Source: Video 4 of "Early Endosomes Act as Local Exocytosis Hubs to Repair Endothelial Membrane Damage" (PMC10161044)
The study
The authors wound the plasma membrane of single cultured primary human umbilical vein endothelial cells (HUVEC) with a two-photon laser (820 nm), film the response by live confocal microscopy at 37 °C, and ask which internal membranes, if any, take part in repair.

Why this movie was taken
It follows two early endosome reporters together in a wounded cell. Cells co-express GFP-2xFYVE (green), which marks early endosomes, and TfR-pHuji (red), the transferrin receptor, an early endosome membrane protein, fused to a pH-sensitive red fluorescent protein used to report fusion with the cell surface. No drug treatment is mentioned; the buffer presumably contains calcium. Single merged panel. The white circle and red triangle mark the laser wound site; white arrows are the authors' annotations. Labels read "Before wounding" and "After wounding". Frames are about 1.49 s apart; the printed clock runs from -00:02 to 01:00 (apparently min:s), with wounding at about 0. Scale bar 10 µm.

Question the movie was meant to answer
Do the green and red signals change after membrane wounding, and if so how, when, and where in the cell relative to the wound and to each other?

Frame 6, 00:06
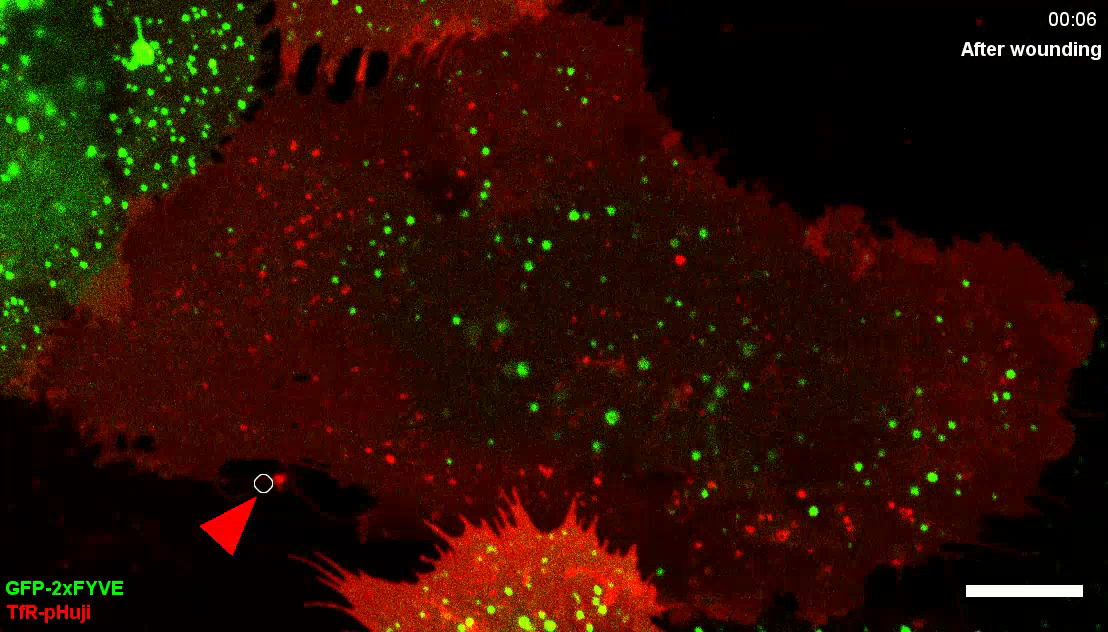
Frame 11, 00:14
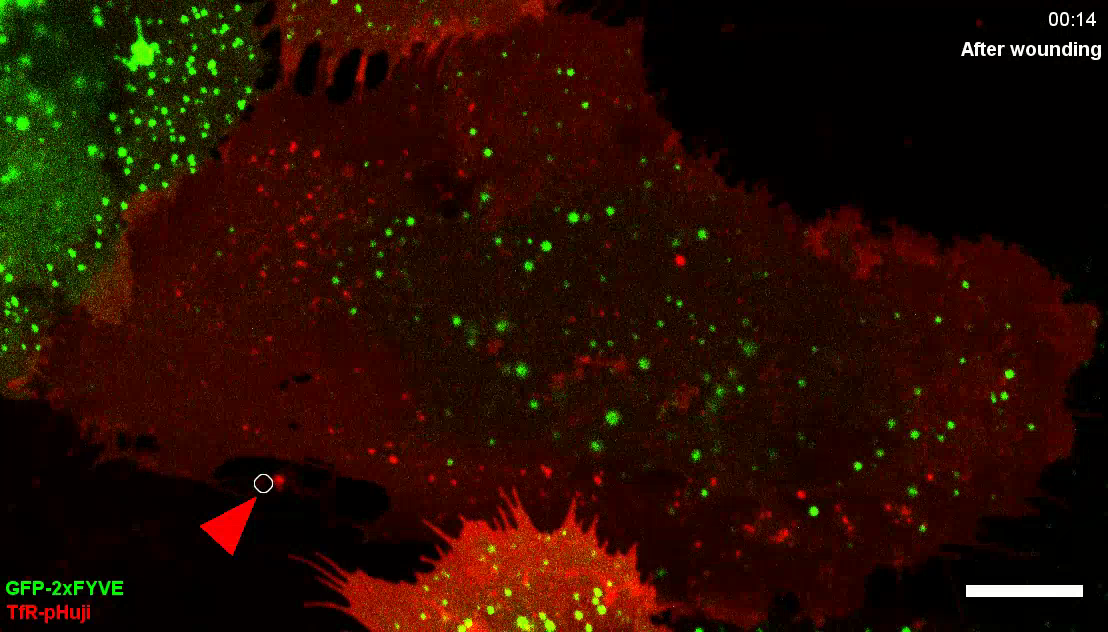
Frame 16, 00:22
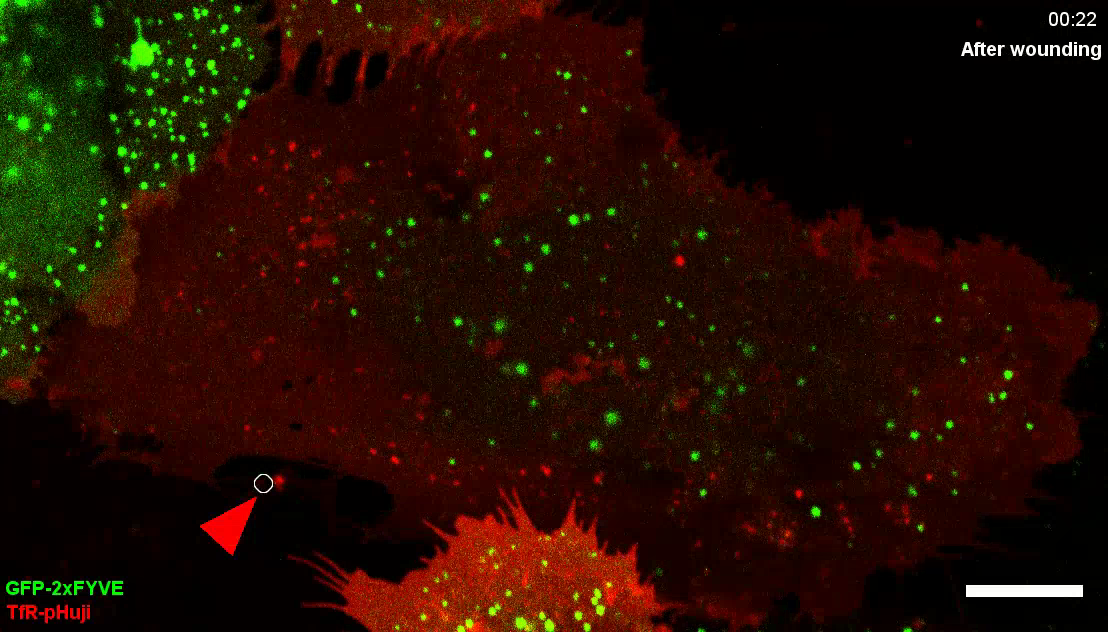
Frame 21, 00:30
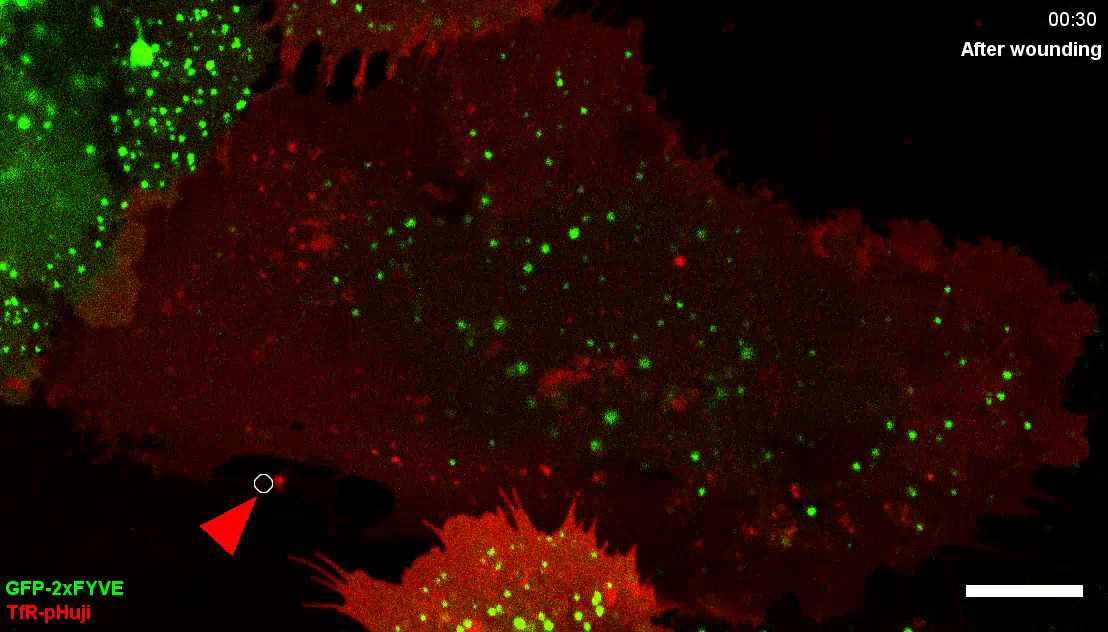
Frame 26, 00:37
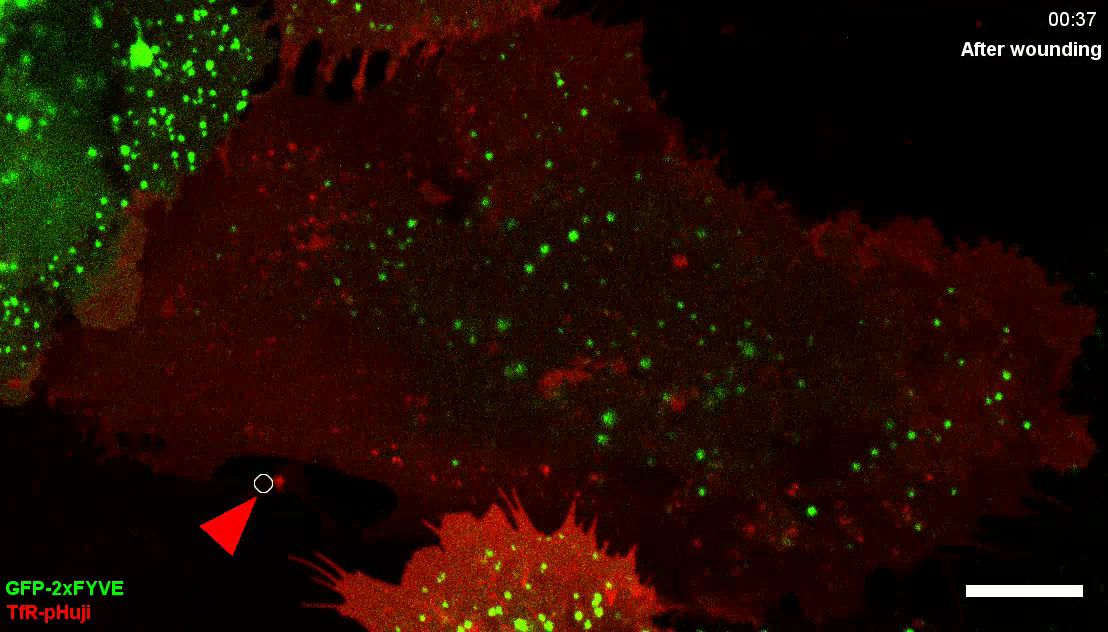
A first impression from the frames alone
A sharply bounded central zone keeps its early endosomes although the front passes around and beyond it. The spared area begins about where diffuse TfR-pHuji steps down. Endosomes on the wound side of that boundary convert, and those inside mostly keep FYVE, while a cluster farther from the tear converts. Distance alone therefore cannot set fate. The dim zone probably marks thicker cytoplasm around the nucleus, where the optical plane is away from both surfaces, so proximity to plasma membrane is a likely requirement. A different endosome subset or poor calcium access are alternatives. If depth is the rule, the thin lamella is a ready-to-fuse reservoir and the cell centre a protected one.

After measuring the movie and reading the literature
Repair endosomes fuse less in the cell centre
In one torn human endothelial cell, 17 of 66 internal vesicles in the central zone vanished within 4 seconds, against 81 of 128 at the same distance from the tear elsewhere; why the centre is spared was not tested.

What is not tested comes first: there is no z-stack, no calcium signal in this cell, and no marker that separates endosome kinds. The cause of the pattern is therefore open.

When an endothelial cell's edge is torn, early endosomes near the tear fuse with the surface: the green FYVE coat disappears and TfR-pHuji lights up red. In this cell endosomes in the central, red-dim zone did this less. By 4 s, 18 of 68 were lost there and 160 of 226 elsewhere. At 15-45 um from the tear it was 17 of 66 against 81 of 128, and resampling whole image blocks leaves a gap of 0.37 (range 0.17-0.55). The unwounded neighbour kept 98% of 55. A cluster beyond the zone converted, so wound distance is not the only rule in this cell.

Several measurements narrow the claim. Sixteen of 68 central endosomes did fuse with a red flash. The step is about 5 um wide and starts outside the dim contour. The bright far-right lamella was spared as well, 5 of 21 lost. Matching also for distance to the cell edge reduces the gap (13/43 against 31/59), puncta of middle brightness show almost none (9/22 against 14/28), and red dimness barely counts once edge distance is in the model. So 'central' or 'far from the edge' is supported; 'dim, hence thick' is not separated from it. Spot sharpness, a weak focus readout, did not predict fate.

Video 1, a second cell with the same marker, shows the same direction by green background (0.21, range 0.11-0.34), as do LAMP1 organelles in Video 2 (0.18), without edge matching. Fig. 1A and S22 look similar; Fig. 3A/S11E and 5A show clusters forming in the interior too.

Fewer membrane-apposed endosomes in thicker cytoplasm is my best guess (0.45). It fits the flat HUVEC profile and the published rule for docked peripheral lysosomes. Lower central calcium (0.25) is the main rival, and Fig. 4B shows no central shadow in another cell.

The source paper analyses by wound distance but plots a cell-edge region that loses more than the whole cell (Fig. 1H). What remains new is a centre-to-surround comparison at matched wound distance in one cell: a new case of a known kind, modest in interest. A z-stack or TIRF/confocal pair with calcium imaging would decide it.

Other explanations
1. Lower or briefer calcium in the centre (about 0.25). For: the paper says fusion needs high calcium near the wound and histamine does not suffice; the far bright lamella is spared too. Against: Fig. 4B shows the R-GECO wave over much of another cell without a visible central shadow; the indicator may saturate. Untested here.
2. Edge-proximal pool unrelated to thickness, e.g. cortex, tension or fusion machinery (about 0.15). For: edge distance is at least as good a predictor as dimness. Not separable here.
3. Different endosome subset or maturity (about 0.1). Zone puncta that convert flash as strongly (median red gain 52 v 41), which does not rule it out.
4. Detection artefact (about 0.05). A missed red flash cannot explain green that persists; the neighbour shows no early loss.
5. Wound distance alone: rejected in this cell (block-resampled gap 0.17-0.55), though it acts as well.

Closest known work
Nearest opened: PMC10161044 (source; text read in parts): same process, with a cell-edge ROI already losing more. Left as new: comparison of centre and surround at matched wound distance, in one cell.
PMC10667805 (opened by keyword): injury-triggered early endosome fusion seen by TIRF, 150 nm depth; no centre/periphery comparison in passages read. 
PMC3869752 (opened by keyword): lysosomes; states that peripherally docked lysosomes fuse on calcium rise, citing Jaiswal 2002 ('Membrane proximal lysosomes are the major vesicles...'). That paper, PMC2173094, could not be opened. Same principle, other organelle. 
PMC11672324 (opened by keyword): same group, HUVEC; fusion varies with membrane tension; no central zone found. 
PMC439782 (abstract only): TIRF of lysosome fusion.

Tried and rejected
Wound distance as sole rule: rejected in this cell. Bleaching, drift, focus for the early loss: rejected by neighbour. Missed flash: cannot explain retained green. Spot sharpness as depth readout: no effect, so it gives the depth idea no support. Dimness as better than edge distance: not shown; edge plus tear AUC 0.82, dimness plus tear 0.81. Video 1: edge coefficient reverses once background is included, so the two cells disagree on edge distance. Video 5 (histamine): 97% kept 6 s after the reference frame, later 74%, put down to movement; reference frame near the labelled addition but not verified. First Video 1 run printed no numbers and included scale-bar marks; replaced by a check.

